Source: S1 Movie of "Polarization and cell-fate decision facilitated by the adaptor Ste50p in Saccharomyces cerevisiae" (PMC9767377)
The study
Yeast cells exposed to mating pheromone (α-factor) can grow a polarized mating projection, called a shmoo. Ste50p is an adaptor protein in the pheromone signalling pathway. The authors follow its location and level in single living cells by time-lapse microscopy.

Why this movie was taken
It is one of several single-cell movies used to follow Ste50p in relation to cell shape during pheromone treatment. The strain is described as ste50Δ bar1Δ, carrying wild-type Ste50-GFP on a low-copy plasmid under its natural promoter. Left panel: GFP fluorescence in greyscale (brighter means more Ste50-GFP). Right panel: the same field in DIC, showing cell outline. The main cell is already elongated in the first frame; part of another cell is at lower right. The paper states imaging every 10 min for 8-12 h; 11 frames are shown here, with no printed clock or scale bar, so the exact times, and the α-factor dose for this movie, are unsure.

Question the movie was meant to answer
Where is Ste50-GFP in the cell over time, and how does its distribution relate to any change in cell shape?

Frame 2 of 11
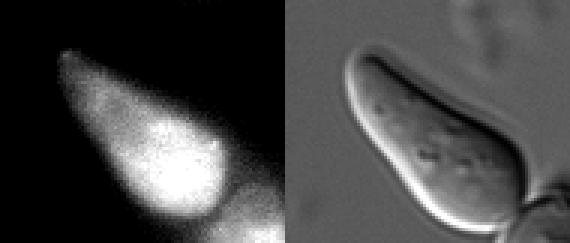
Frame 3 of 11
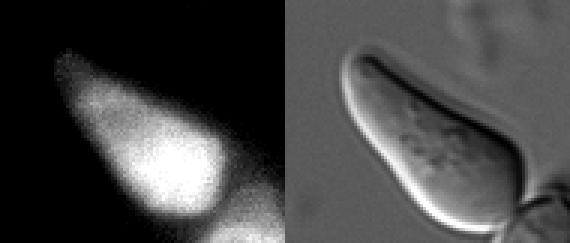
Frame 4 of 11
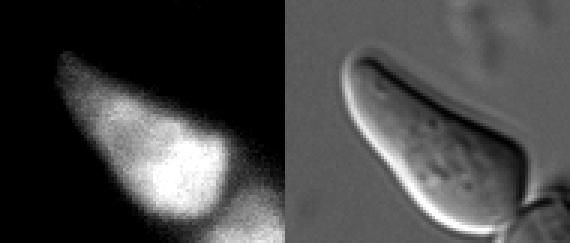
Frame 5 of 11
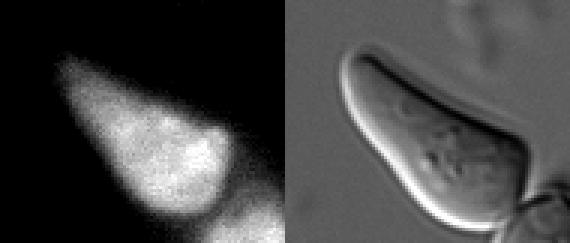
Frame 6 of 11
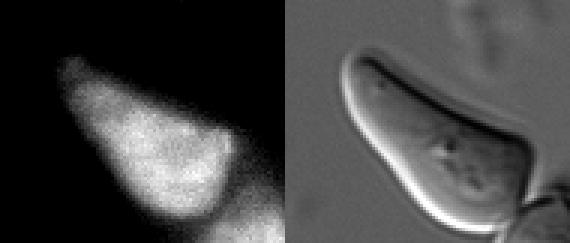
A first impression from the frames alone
Ste50p spot marks the rear edge before a second projection grows there, then recurs at the moving corner. Frames: a small bright spot lies at the still-rounded rear edge in frame 2, before any shoulder is clear. The same region bulges from frame 3, and edge-separated patches return at the advancing corner in frames 6, 7, 9 and 11. The corner is thin, so thickness alone should make it dim. Knowledge: Ste50p binds Ste11 and, through its RA domain, Cdc42, so it could join a polarity site. Inference: Ste50p may arrive with, or ahead of, the switch in polarity, rather than only filling a finished projection. The early spot is a single frame, and frames 3-4 are too bright to follow it.

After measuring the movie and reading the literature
Ste50p spot marks where second projection grows
In one yeast cell a small patch of the signalling protein Ste50p appears at the edge one frame before a second mating projection visibly bulges there, which is exactly what the paper made this movie to show.

A yeast cell held in mating pheromone can abandon one projection and start another. Here the back of an already pointed cell turns into a second corner, and the question is whether a spot of Ste50p marks that place first.

Limits come first. Two decisive controls, a free cytosolic fluorophore and a second-channel polarity marker, do not exist in these movies. The early spot is one frame in one cell, that cell is displaced in the same frame, and up to 18% of it is saturated in frames 1-3. In the two other wild-type cells I scored, spots sit at the projection site, but the lead is not clear: ambiguous in S2, and absent in S4, whose site is already bulged in frame 1. So the spot is at the site in 3 of 3 cells, with a clear lead in 1 of 3.

Within this cell the observation holds. In frame 2 the spot scores z 5.3, against 2.8 at the 99th percentile of a simulated smooth cell of the same shape, and nothing else on the rim exceeds 2.9. Frame 1 has none. Clear spots return in frames 6, 9 and 11; frames 3 and 8 are marginal, and 4, 5, 7 and 10 do not pass. Two weaker peaks lie on the flank beside the corner, while the left half with the old tip stays at 2.6 or below. The DIC outline shows a local bulge by frame 3 and none measurable in frame 2.

The RA-domain mutant movie has rim peaks above 4 in only 5 of 104 cell-frames, though its different scale makes it a weak control. Patches also wander at places without a clear projection, as in S23.

None of this is new. Fig 2B is this same cell, with arrowheads on the same spot at 220 min and on the start of polarization at 230 min. The text reports cortical Ste50p foci before first and second projections, the disengagement in its frames 3 and 4, 64.4% of 59 polarizing cells, a 13.2 min mean lag, and a mutant without patches that polarizes late. The authors also suggest a polarisome role. Second projections and mobile polarity sites are known elsewhere.

The observation is real and the early-patch reading is the paper's headline. Whether Ste50p precedes the polarity switch itself is untested. Interest is low.

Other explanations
These are alternatives to the best explanation:
1. Real patch, but growth had already begun below the resolution. For: S2 ambiguous and S4 already bulged when spots are seen; whole back shifts in frame 2. Against: no local corner in frame 2. About 10%.
2. Cytoplasm, vesicle or focus/tilt change. For: displacement in spot frames 2 and 9; flank peaks in frames 5-6. Against: frames 6 and 11 have spots with little displacement; spots are compact and at the site; few in the mutant (5 of 104 cell-frames). About 12%.
3. Noise or clipping. Against: z 5.3 against null 2.8. About 3%.
Separate question, compatible with the best explanation: Ste50p follows Cdc42/Bem1-type polarity proteins but precedes visible growth. I judge this more likely than Ste50p coming first, from established knowledge only; nothing here tests it.
Patches at sites that never grow do occur (S23; authors' wandering patches), so a patch alone does not predict growth.

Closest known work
PMC9767377 (opened; source): nearest and identical - same cell, spot, order and proposed meaning, plus population counts and an RA-domain mutant. Nothing is left as new. PMC8824340 (opened, selected passages): wild type makes a second projection by 4 h of alpha-factor; polarisome proteins rather than Ste50p. PMC9027094 (opened, selected passages): mobile polarity sites in G1-arrested mating cells; not Ste50p. PMC2735001 (search abstract only): multiple projections under prolonged alpha-factor.

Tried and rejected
Tests the claim needs: (a) spot above shape-matched noise - passed in frame 2; (b) spot leads outline in other cells - did not come out clearly (S2 ambiguous, S4 no lead); (c) RA mutant - few peaks, weak control; (d) free cytosolic fluorophore and (e) a polarity marker in a second channel - cannot be run, no such movie. The first null run crashed at frame 8 and was repeated. S13 scoring rejected because cells merged. The first mutant count (6 of 48 frames) used a merged mask and was replaced by the per-cell count in a check. Frame 1 to 2 whole-edge movement not taken as growth because the cell was displaced.

